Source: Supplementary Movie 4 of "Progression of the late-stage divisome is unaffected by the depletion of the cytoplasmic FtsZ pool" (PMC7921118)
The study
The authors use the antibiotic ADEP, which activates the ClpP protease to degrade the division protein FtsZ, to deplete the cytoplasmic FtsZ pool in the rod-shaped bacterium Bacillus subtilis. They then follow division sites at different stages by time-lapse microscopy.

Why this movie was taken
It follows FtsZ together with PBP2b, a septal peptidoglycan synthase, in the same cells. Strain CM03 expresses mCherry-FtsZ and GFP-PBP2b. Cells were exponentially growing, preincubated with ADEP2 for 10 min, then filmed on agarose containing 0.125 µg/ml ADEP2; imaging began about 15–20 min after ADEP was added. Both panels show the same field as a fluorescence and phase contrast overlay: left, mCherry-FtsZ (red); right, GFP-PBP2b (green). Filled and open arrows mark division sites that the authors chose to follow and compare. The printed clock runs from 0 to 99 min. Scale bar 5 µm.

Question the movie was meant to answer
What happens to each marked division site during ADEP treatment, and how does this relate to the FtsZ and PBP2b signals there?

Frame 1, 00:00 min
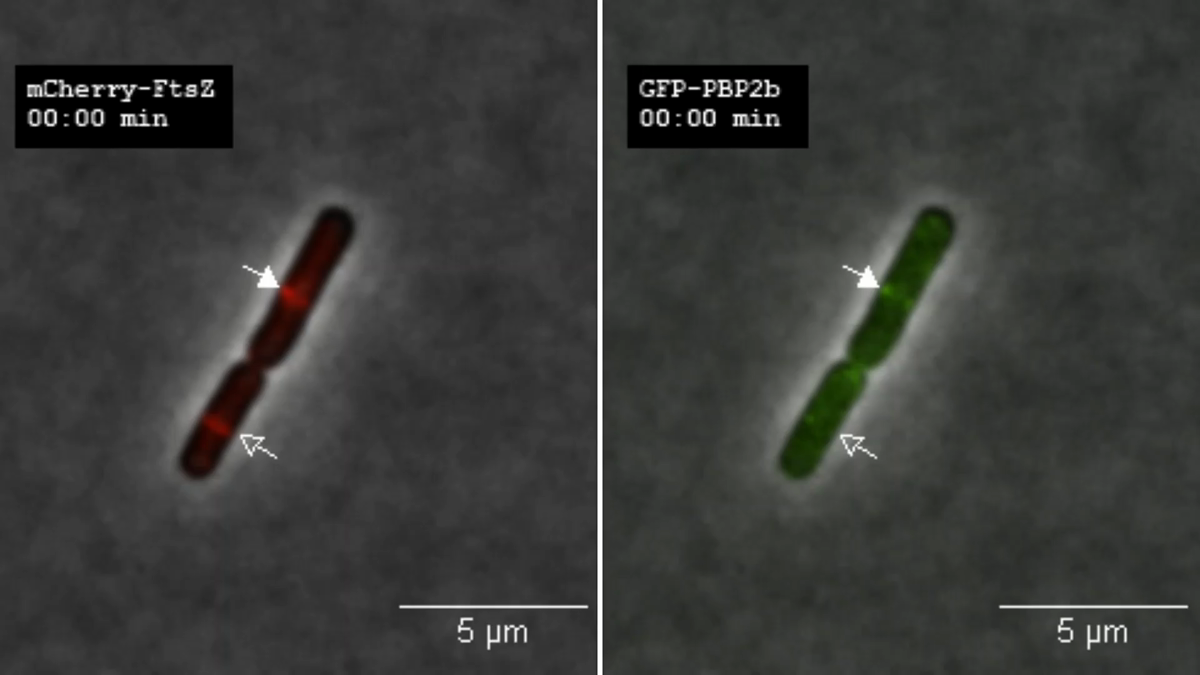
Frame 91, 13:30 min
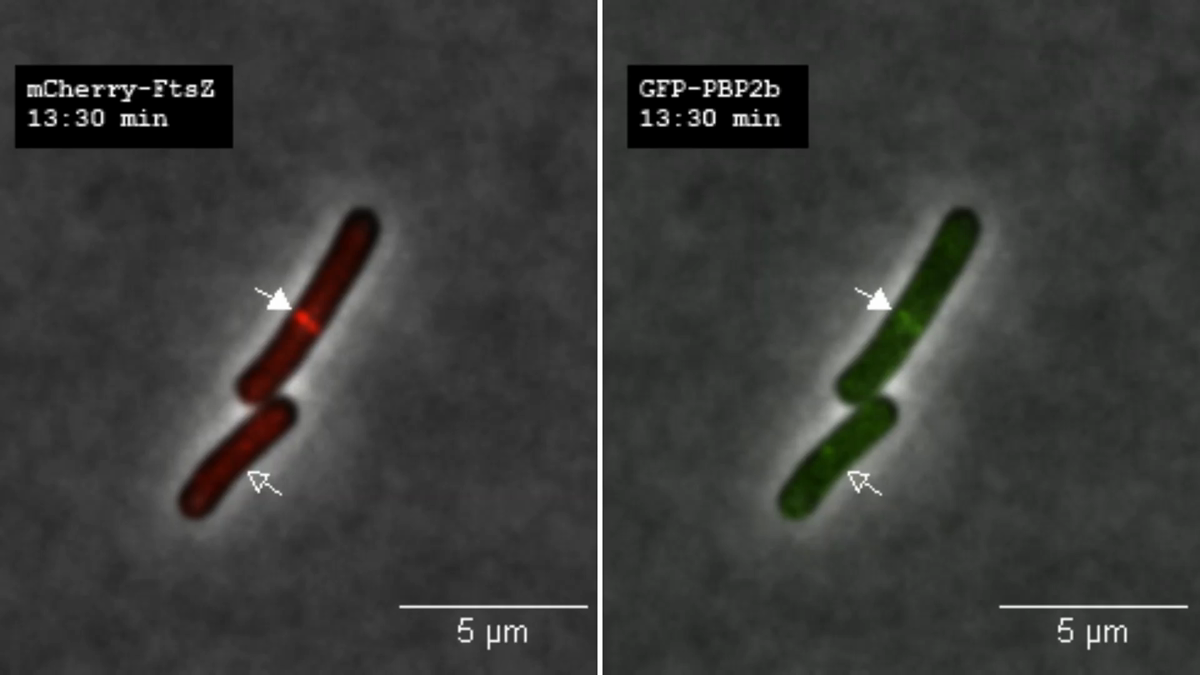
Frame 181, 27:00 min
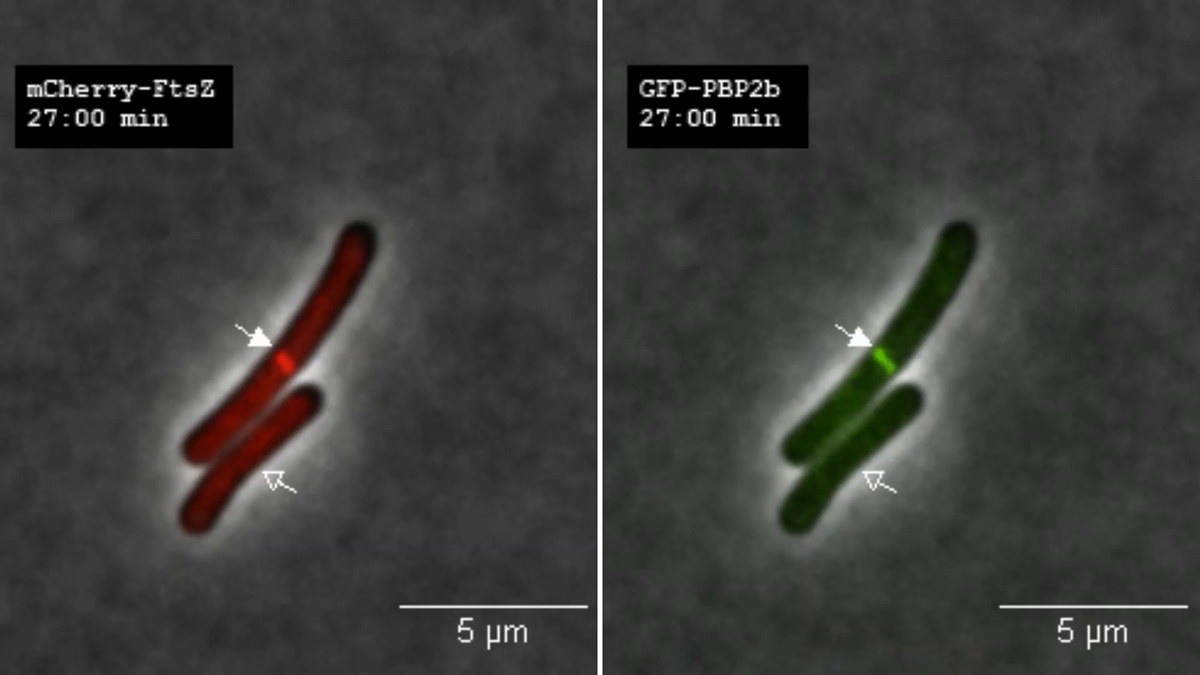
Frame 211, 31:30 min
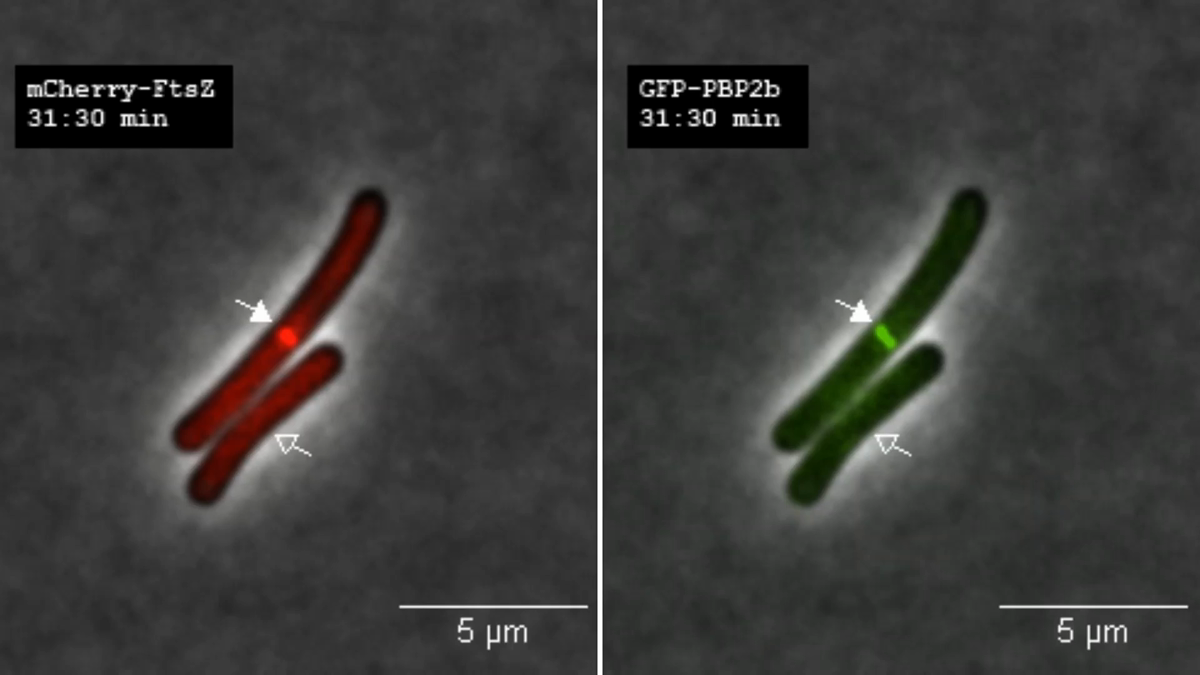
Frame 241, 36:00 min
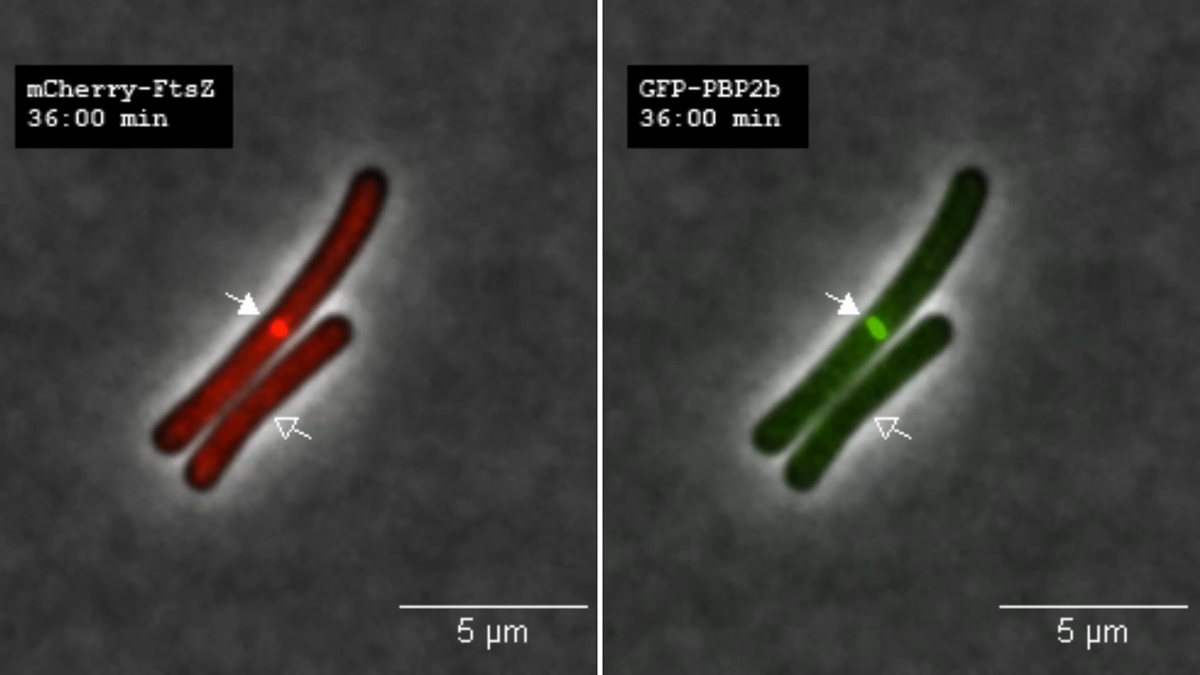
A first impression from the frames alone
The surviving ring condenses during FtsZ depletion before most of its PBP2b arrives. Seen: by 13:30 the filled-arrow mCherry-FtsZ band is thinner and brighter, while PBP2b is still only a weak bar. The clear PBP2b rise comes at 18:00-22:30. The sister's ring is already lost by 13:30, so the two fates diverge before most PBP2b is loaded. Inference: the switch that makes a ring resistant to depletion may be filament bundling or condensation, an earlier divisome protein, or a small PBP2b pool already present at 0:00. Abundant PBP2b would then be a result of commitment rather than its cause. It is also notable that a site can go on recruiting synthase roughly 35-55 min after ADEP was added.

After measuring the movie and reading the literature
Surviving division ring tightens before its wall-builder accumulates
In one pair of bacteria losing the division protein FtsZ, the ring that survived narrowed first and gathered most of its wall-building enzyme minutes later, although it already carried a little of that enzyme when filming began.

What could not be tested comes first. The order 'FtsZ tightens, then PBP2b loads' can be measured at one surviving site only, because the other three movies lack a PBP2b label. No experiment here perturbs PBP2b or FtsZ bundling, so cause is untested.

At that site the order is real. FtsZ width falls from 0.49 to 0.33 µm between 0 and 13.5 min, whichever of 36 fit settings is used, while PBP2b stays flat (28 to 21). PBP2b then rises to 37, 67 and 91 at 18, 22.5 and 31.5 min. The ring starts to shrink across the cell at 22.5 min. The sister's FtsZ band fades from 46 to 6 by 13.5 min, so most PBP2b arrives after the two fates have separated.

Several measurements go against the wider reading. The survivor already carried PBP2b at 0 min (contrast 21.6, background 2.9±4.1). The doomed ring had as much FtsZ and was thinner, so narrowness did not mark fate in this pair. The doomed site may itself have had faint PBP2b at 4.5 min (9.0, within background). The brightening follows a cell-wide rise in red, which probably reflects tagged FtsZ or its stable products rather than the depleted pool (inference).

In Movies 1-3 all 6 surviving rings thin within 5 min, half of them by only 0.01-0.02 µm, and 4 of 6 brighten. There the survivors do start thinner than the doomed rings, opposite to the main movie. So thickness may well track stage, and the main pair is the exception.

The paper prints this pair and its class of weak but clear PBP2b constricts in 22 of 27 cases, against 0 of 113 with none or weak. Five failures show that a little PBP2b is not sufficient. Whitley et al. already report condensation, then PBP2B arrival and constriction, with PBP2B tracking survival better than FtsZ when treadmilling is arrested.

My reading, about 75%: an intermediate ring with some PBP2b finished its normal maturation during depletion. Seen: the order, in 1 of 1 site. Not shown: that condensation, or early PBP2b, protects. What is left as new is a timing detail, bulk synthase loading roughly 33-50 min after ADEP was added (from the stated 15-20 min delay), in one cell.

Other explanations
1. Condensation itself protects and abundant PBP2b only follows (about 25% as the causal claim; overlaps the above). For: thinning comes first; 6 of 6 surviving rings in Movies 1-3 start thinner than the doomed one. Against: in the only PBP2b pair the doomed ring started thinner and the survivor had PBP2b before thinning; when treadmilling is arrested PBP2B correlates strongly with constriction and FtsZ signal weakly, and 60% of mature rings are blocked by PC58.
2. Display or label effect (under 10% for thinning, about 50% for absolute brightening). Cell-wide red climbs; an N-terminal GFP tag leaves a stable, C-terminally trimmed FtsZ product under ADEP, and mCherry-FtsZ probably behaves alike (inference); inducer stays in the pad. Red is therefore not a pool readout. Low-end clipping of the overlay cannot be excluded.
3. Tilt or focus alone (about 15%). Against: the free-tilt fit still thins; single focal plane, so focus cannot be tested.
4. Depletion slow or partial, so the ring simply matured (about 40% as a contribution). Against: the sister ring is lost by 13.5 min. No FtsZ level can be measured here.

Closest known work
PMC8079713 (Whitley 2021, opened by passages) is nearest. Same: B. subtilis, condensation before constriction, PBP2B arriving just before constriction, PBP2B level rather than FtsZ signal tracking which rings survive. Differs: PC190723 arrests treadmilling, ADEP depletes FtsZ. Left as new: only the order and timing followed at one site under ADEP.
PMC5108771 (opened by passages): Z-rings disassemble on prolonged loss of late proteins; no ADEP.
PMC7327170 (opened by passages): tagged FtsZ products under ADEP; bears only on the red signal.
PMC10994842 (opened by passages): septal synthesis without treadmilling; not about arrival order.
PMC8085161 (Squyres 2021): could not be opened; known here by its title in a reference list.

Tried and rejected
FtsZ brightening as recruitment: rejected, ring/cytoplasm ratio and integrated band are flat to 13.5 min. Phase-contrast waist to time constriction: no local waist up to 36 min, whole rod appears to narrow. Gaussian PBP2b fits at the open site: wandered to broad or off-site solutions, replaced by sliding contrast. 2-D PBP2b fits at 0 and 4.5 min at the filled site lock onto one spot, so the 1-D profile is used. FtsZ fits from 45 min: ring gone. Movie 3 open ring at 10 min: fit failed, no band; Movie 1 open site later sits in clutter. Measuring Supp. Fig. 3 pixels: no figure files in the sandbox. My earlier statement that 5 of 6 rings brightened within 5 min was wrong; it is 4 of 6.

